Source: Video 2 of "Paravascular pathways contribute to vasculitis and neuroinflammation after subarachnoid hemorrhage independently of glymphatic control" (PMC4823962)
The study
The authors model SAH in anaesthetised mice, mostly by injecting arterial blood into the cisterna magna, and image the living brain to ask whether the spaces along blood vessels are involved in the later complications.

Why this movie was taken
It appears to be one of the live two-photon recordings of the cortex through a thinned-skull window after SAH. No genotype or drug is given for it. By the paper's usual labelling, green is FITC-dextran (2000 kDa) mixed into the injected blood, and red is Texas Red-dextran (70 kDa) given intravenously to mark the bloodstream inside vessels. Single panel; the printed clock runs from 0 to about 147 s; its zero relative to the injection is not stated. Scale bar 50 µm.

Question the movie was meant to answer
How do the injected blood and the brain vessels look and behave over the minutes recorded?

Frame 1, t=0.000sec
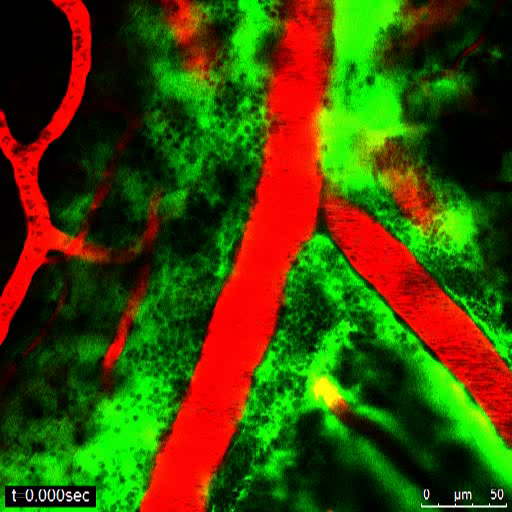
This is the living surface of the mouse cortex, where pial vessels run through the cerebrospinal fluid of the subarachnoid space and send branches into the brain. That fluid normally holds almost no red cells, and it continues into narrow spaces along the vessels; fluid and solute exchange there has been described in other work. The recording tests where spilled blood settles and whether flow persists beside it.

Blood has already spread around these vessels. FITC-dextran fills broad, uneven territories along both large trunks, and the many dark dots in it, roughly 4–5 µm across, are most likely injected red cells excluding the dye, so cells as well as plasma have arrived. Texas Red-dextran remains largely within sharply bounded lumens, with no obvious gross leak. A smooth dark band, probably vessel wall, separates the oblique vessel from the FITC; with its streaked lumen, which suggests red cells moving quickly during scanning, this makes it a plausible artery. The central trunk has a thinner edge, but one plane cannot say whether it is an artery or a vein, and its plasma is recorded too brightly to show passing cells. In the looping vessel at the side, individual red cells are resolved, hinting at slower flow. The small vessel between the trunks shows both dyes at its tip, which could be leakage or simply overlap in depth. Later frames must show whether the extravascular cells move.

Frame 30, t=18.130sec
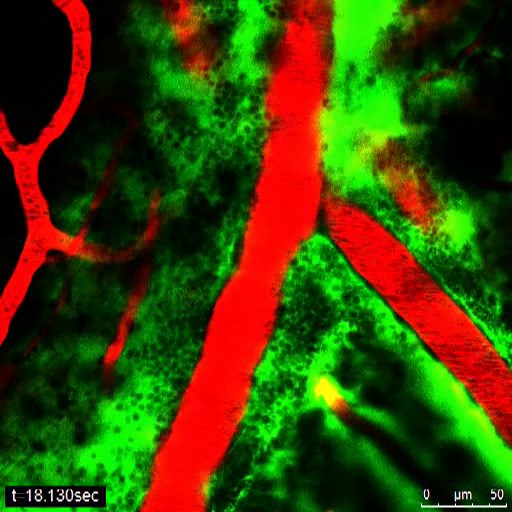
Blood keeps flowing inside the vessels, while the blood spilled around them is nearly stationary. In the looping vessel the dark red cells occupy new positions each time, so that lumen is perfused, although sampling is too coarse to follow single cells or give a direction. The oblique vessel's streaks also keep changing, as expected if cells are still passing during the scan.

Outside the lumens, the FITC-filled territories keep their outlines, and the red-cell-sized dark spots beside the trunks keep much the same packed, honeycomb arrangement. Free cells in moving cerebrospinal fluid should have been carried off within 18 s, so these are probably held by crowding, trabeculae or early fibrin; the dyes cannot distinguish these.

The central trunk starts to narrow just below its meeting with the oblique vessel, from about 31 to 28 µm, and its edge becomes stepped there. The oblique vessel keeps its calibre of about 28 µm and the neighbouring cells keep their places, so a small local constriction is more likely than tissue movement. The double-labelled tip between the trunks has not spread, which argues against a brisk leak there.

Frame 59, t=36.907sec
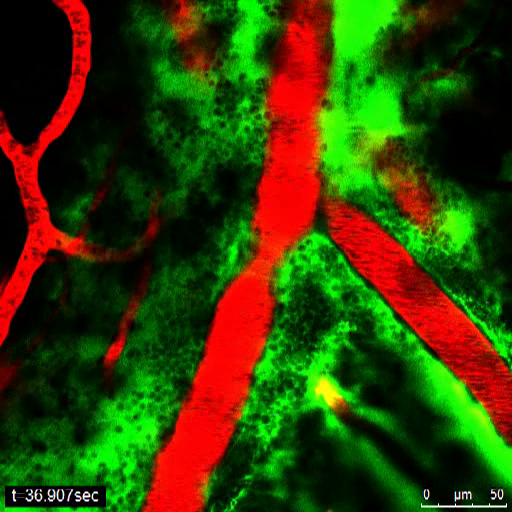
The central trunk is narrowing, most sharply just below where the oblique vessel meets it. The shallow step there deepens through the interval into a waist of about 14 µm, roughly half its former width, while the trunk above and below narrows by only about a tenth. The oblique vessel holds its calibre and the surrounding red cells keep their arrangement, so the layer in view has not changed and tissue movement is a poor explanation.

The tissue beside the waist, with its FITC-dextran and trapped cells, follows the lumen inward. Contraction of smooth muscle over tens of seconds could do this, and focal 'bottleneck' and pearl-string spasms of pial arterioles are known after SAH in mice (PMC8395146). If the trunk is a vein, partial collapse under outside pressure is also plausible. The waist's weaker Texas Red signal fits a lumen also thinned in depth. Dark streaks, probably passing red cells, become visible within the trunk, but the plasma signal is also recorded less brightly from about 29 s, so they show that blood still moves rather than that its flow has changed.

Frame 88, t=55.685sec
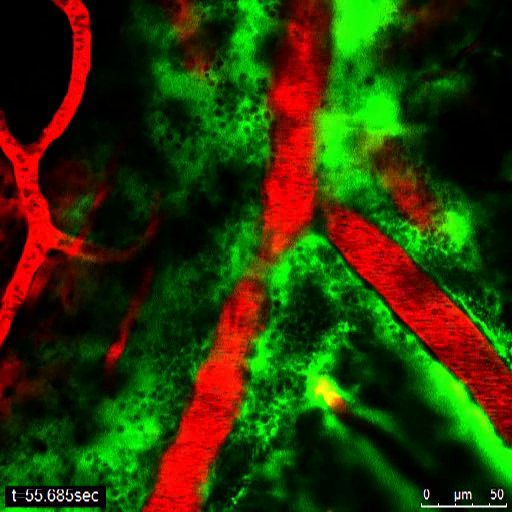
Two things happen: a vessel probably leaks and the central trunk keeps closing. From about 38–41 s, Texas Red-dextran appears outside the lower limb of the looping vessel, then spreads along it and, by about 49 s, past the branch point, filling gaps between dark, cell-sized spots. A thin dark line, probably the wall, separates this dye from the lumen. Because the layer in view is unchanged, plasma has probably escaped through a focal breach, though the source may lie below the plane or beyond the field. The patch beside the lower limb peaks at about 45 s and has lost nearly half its signal by 53 s, suggesting the dye was diluted or carried away, so fluid here can move even where cells are trapped. Its further fading after 54 s partly reflects weaker recording, since both dyes dim together across the field.

The trunk's waist is now about 11 µm, a third of its width at the start, and the trunk above and below has also narrowed, by a fifth or more just below the waist. The oblique vessel keeps its calibre, so the response is selective. The narrowing preceded the visible leak, so the leak probably did not start it; constriction or compression both remain possible.

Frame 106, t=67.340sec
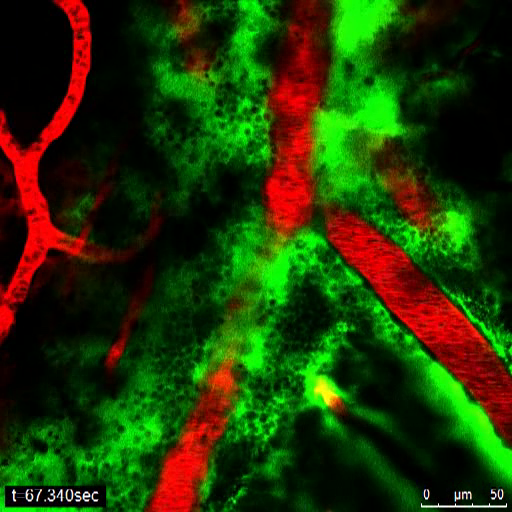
The closure of the central trunk is spreading along the vessel. The waist has become a stretch roughly 70–80 µm long with little Texas Red-dextran left in focus, and most of this extension, into the segment below, occurs by about 63 s. Isolated faint patches remain there, probably plasma in a nearly emptied lumen, while FITC-dextran and trapped cells close in beside and probably over it. The rest of the lower trunk also narrows and grows streakier; the upper trunk narrows only slightly.

A clot alone would more likely leave a dark plug in a lumen of normal width, so inward wall movement fits better. Constriction passed between mural cells or collapse as filling pressure falls could both spread this way, though part of the segment may have sunk below focus. Flow through the trunk is probably severely reduced. The oblique and looping vessels stay open, so cortical perfusion has not failed generally. The dye outside the looping vessel continues to fade, with no fresh leak visible.

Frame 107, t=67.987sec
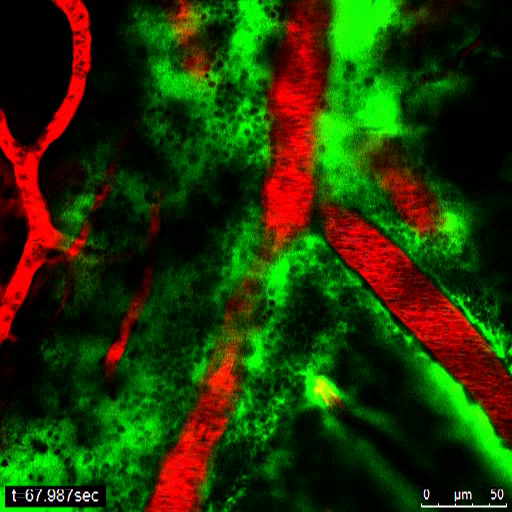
The imaging plane starts to move relative to the cortex, by refocusing or tissue displacement, rather than any vessel changing calibre. Within 0.65 s, the curved side branch of the looping vessel drops out of view while thin vessels beside it sharpen, and the vessel fragment near the oblique vessel also becomes clearer. Branches are unlikely to empty and fill together so fast.

The shift is informative about the central trunk. Texas Red-dextran now reaches a little further into the gap from both ends, and faint patches containing dark spots, perhaps red cells, show between them, so some lumen persists just beyond the previous plane. A constricting trunk would sink away from a plane near its upper surface in this way. The shift does not undo the narrowing: between the trunks the same packed red cells are still in view as at the start, when the trunk beside them was over 30 µm wide, and the lower trunk is now only about 21 µm. The closure therefore mostly reflects real narrowing, with loss of focus exaggerating it. The oblique vessel keeps its calibre and changing streaks.

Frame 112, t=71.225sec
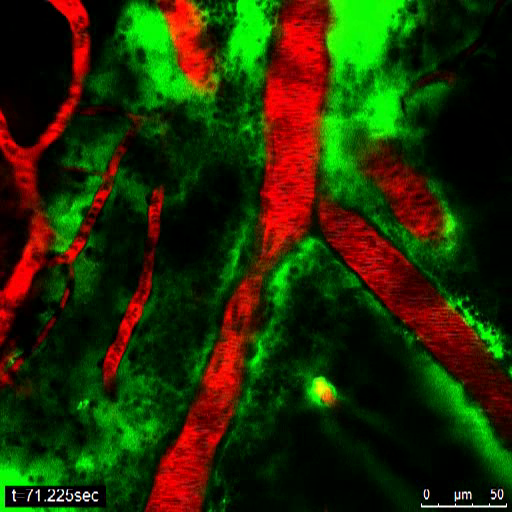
The central trunk is constricted but open and carrying blood. Over 3.2 s, as the imaging plane moves steadily deeper, Texas Red-dextran becomes continuous through the apparent gap, and the streaks along it suggest that red cells are still moving. The upper trunk regains most of its starting width, so part of its narrowing came from a plane near its top. The waist does not: it is about 9 µm wide against 31 µm at the start, and the lower trunk is about 22 µm against 35 µm. A deeper cut through an unchanged vessel should not be this narrow, so a real, segmental constriction or compression is likely, though not full occlusion.

Fine vessels, some joined to the looping vessel, sharpen together while that vessel's branch region fades. These branches are about one red cell wide and their dark cells line up in single file, changing position between scans, so the small vessels are perfused too.

The packed extravascular cells disappear beside the trunk, probably because they lie nearer the surface, not because they washed away. FITC-dextran still lines the trunk here as narrow bands, consistent with blood plasma in a perivascular space, although this plane alone cannot define that compartment.

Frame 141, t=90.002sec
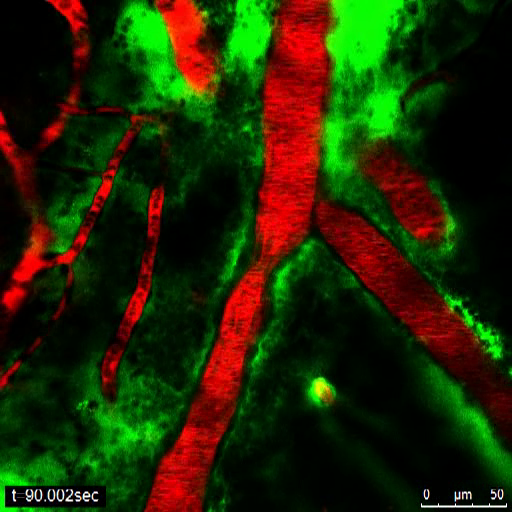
The vessels keep carrying blood, and the imaging plane settles at a nearly constant depth. After a small further change by about 74 s, the fine branches beside the looping vessel stay sharp. Their red cells change places between scans, mostly in single file, so perfusion continues here despite the surrounding blood.

The central trunk stays continuous and streaked with flow, but constricted. Its waist persists at about 10 µm, roughly a third of the width of the upper trunk, while the stretch just below it fills from about 16 to 21 µm, the first sign of partial relaxation or refilling. The lower trunk remains near 22 µm, so the narrowing has lasted well beyond the change of depth and is not an occlusion.

FITC-dextran bands hold their position along both trunks. The small vessel between them now looks like a Texas Red core within a FITC rim, fitting a penetrating vessel seen nearly end-on inside a dye-filled sheath better than a leak. There is no spreading Texas Red beside the looping vessel in this interval.

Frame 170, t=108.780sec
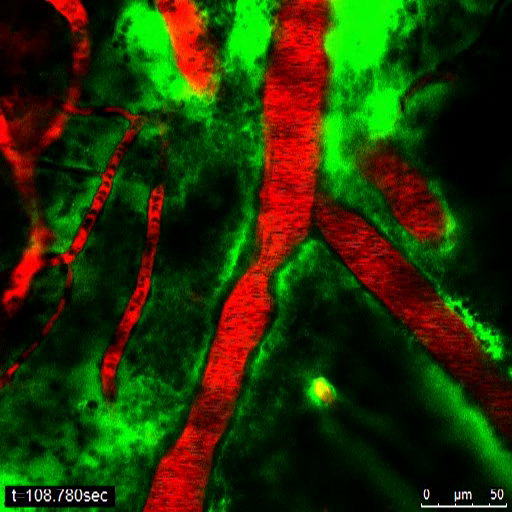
Texas Red-dextran escapes, or is carried, into the space inside the bend of the looping vessel for a second time. It appears within about one scan at 98 s, as diffuse patches beyond the sharp lumen, then loses about half its signal by 108.8 s. Neighbouring capillaries stay in focus, so a depth shift explains this poorly. Two similar episodes suggest intermittent plasma escape with quick dilution or clearance, though the breach itself is not visible.

The thin capillary below the branch point nearly stalls. Until about 91 s its cells and plasma gaps change with every scan; then, for some 12 s, its remaining plasma gaps creep toward the branch point at only a few micrometres per second and fade until most of it is dark. Fast exchange returns abruptly at about 104 s. A stuck or slowly squeezing leukocyte, or packed red cells, could do this, and leukocyte plugging of capillaries is known but infrequent after SAH (PMC8395146). Adjacent capillaries keep exchanging red cells, so the stall is local.

Just below its waist, the central trunk widens by roughly a fifth, closing on its FITC-lined margin. Refilling or relaxation is plausible; slight local tilting remains possible.

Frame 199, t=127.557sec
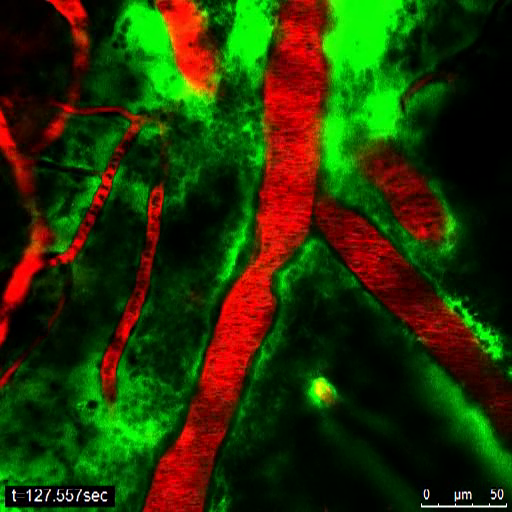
The capillary network keeps flowing but shares blood unevenly. The thin capillary below the branch point slows a second time: from about 121 s the stretch nearest the branch goes dark while the plasma column farther along stays in place or creeps toward the branch and dims, where seconds earlier the pattern had changed with every scan. A second slowing in the same capillary fits an intermittent obstruction, such as a leukocyte or packed red cells, or a small pressure difference across it, better than one lasting plug. The neighbouring capillary's single-file red cells change position throughout, so this is a local effect.

The central trunk fills out slightly further below its waist, pressing toward its FITC-dextran margin, and the waist itself reaches about 14 µm. The gain is modest: both remain well short of their starting widths of about 38 and 31 µm, so this is at most partial relaxation of the constriction, and refilling cannot be separated from it.

The Texas Red haze inside the looping vessel's bend fades further, with no new surge, consistent with dilution or clearance after a brief escape. FITC-dextran outside the vessels barely changes, so the spilled blood remains retained while nearby vessels stay perfused.

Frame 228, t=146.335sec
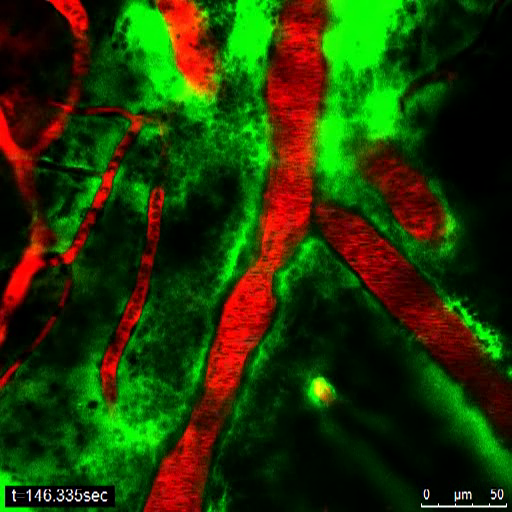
The central trunk narrows again, reversing its recent filling. From about 130 s, and continuing to the end of the interval, the upper trunk loses roughly a fifth of its width, from 32 to 25 µm, most strongly just above its meeting with the oblique vessel. The lower trunk thins by about a quarter, to 18 µm, while the waist stays near 12–14 µm. The FITC-dextran and its trapped cells move in with the wall, while the oblique vessel and the capillaries keep their calibre and focus. This favours a real, reversible calibre change, perhaps slow smooth-muscle contraction or changing pressure across a soft venous wall, over the whole tissue leaving focus. The trunk stays open and streaked by flow, although a local tilt could exaggerate the change.

Faint Texas Red haze returns inside the looping vessel's bend from about 130 s, at less than half the strength of the surge near 98 s. A third small plasma escape is possible, but the looping vessel's junction also sharpens, so a slight depth shift may contribute.

The thin capillary resumes fast exchange at about 128 s: plasma columns and dark cells again change with every scan along its whole length, so its slowing was temporary and not a fixed plug.

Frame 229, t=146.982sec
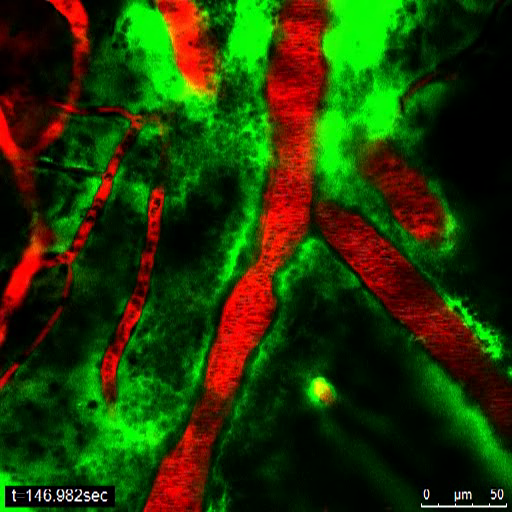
The capillaries deliver red cells in a changing sequence while the spilled blood around them stays put. In the 0.65 s since the last scan, the single-file dark cells and plasma gaps rearrange in both larger capillaries beside the looping vessel. The capillary nearer that vessel, for example, is now dark just below its upper junction, where plasma was bright. Neither is stalled, although cells cannot be matched between scans to give a direction. In the thin capillary below the branch point, plasma now forms a nearly continuous column from the branch. Such quick refilling supports passing red-cell trains or brief flow fluctuations over a fixed clot.

The central trunk stays narrowed but streaked by flow, with no further calibre change, as expected if its wall adjusts over seconds. FITC-dextran and the packed extravascular cells hold their pattern, so the blood remains retained, probably by crowding or early fibrin. The Texas Red haze in the looping vessel's bend shows no new surge, leaving a third leak unconfirmed.

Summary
In this mouse cortex, a large vessel narrows segmentally while blood spilled around it stays trapped and nearby vessels go on carrying blood. At 0 s FITC-dextran and packed cell-sized dark spots, probably injected red cells, already line the large vessels; their arrangement hardly moved while the plane was stable, suggesting crowding or early fibrin. The central trunk narrowed from the first seconds, its waist falling from about 31 to 14 µm by 37 s and 11 µm by 56 s, and by 67 s a stretch of about 70 µm had almost left view. The oblique vessel stayed at 27–28 µm, and the cells between the trunks kept their pattern. The plane then moved deeper (68–74 s): the trunk proved open and streaked by flow, but with a 9–10 µm waist and a lower part of 22 µm against 35 µm. It relaxed partly until about 127 s, then narrowed again from 130 s. Capillaries passed red cells in single file, but one thin capillary nearly stalled at about 91–104 s and slowed again at 121–128 s. Texas Red-dextran haze appeared near the looping vessel from about 38–41 s and at 98 s and then faded, possibly escaped plasma.

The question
The movie answers largely. Spilled blood surrounds the vessels and stays there: FITC-dextran lines both trunks at 0, 71.2, 108.8 and 147 s, and a FITC rim encloses a Texas Red core in the small vessel between them from 71.2 s, fitting a perivascular space around a penetrating vessel. Blood inside keeps moving, shown by changing streaks and red cells. The trunk's calibre changes over tens of seconds: narrowing to 67 s, partial recovery, then renewed narrowing. Depth exaggerates the closure at 55.7–67 s but does not explain it, since the waist stayed at a third of its starting width in the deeper plane. Another recording from the same study shows large vessels narrowing in segments over minutes beside FITC-filled spaces, and pial microvasospasm beside perivascular blood is known after SAH in mice (PMC8395146). The movie shows neither arrival nor clearance of spilled blood. With no wall label, uninjured control or speed measurement in large vessels, it cannot show what causes the narrowing or how far perfusion falls.

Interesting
The trunk becomes beaded, with a waist, a wider stretch and a narrower, dimmer stretch below (108.8 and 147 s), while the oblique vessel does not. Smooth-muscle spasm, perhaps set off by spilled blood or by a spreading depolarization (which briefly constricts arterioles in mice, PMC8037646), or compression of a vein could do this. Confidence is high for changing calibre, low for cause. Fast volume stacks with labelled smooth muscle, calcium imaging and electrical recording, plus vasodilators, would test it.

The thin capillary below the branch point nearly stops for about 12 s, its plasma gaps creeping toward the branch at a few micrometres per second, then restarts abruptly while its neighbour flows. Confidence is high for the slowing, low for cause: a leukocyte, packed red cells or a small pressure difference. Line scans with leukocyte and platelet labels would distinguish these.

Texas Red haze comes and goes near the looping vessel, which could mean brief plasma escape and quick dilution. Confidence is low to moderate: both main episodes came while the depth was stable, but no breach is seen. Depth-tracked stacks, intravenous tracers of different sizes and later wall staining would test it.

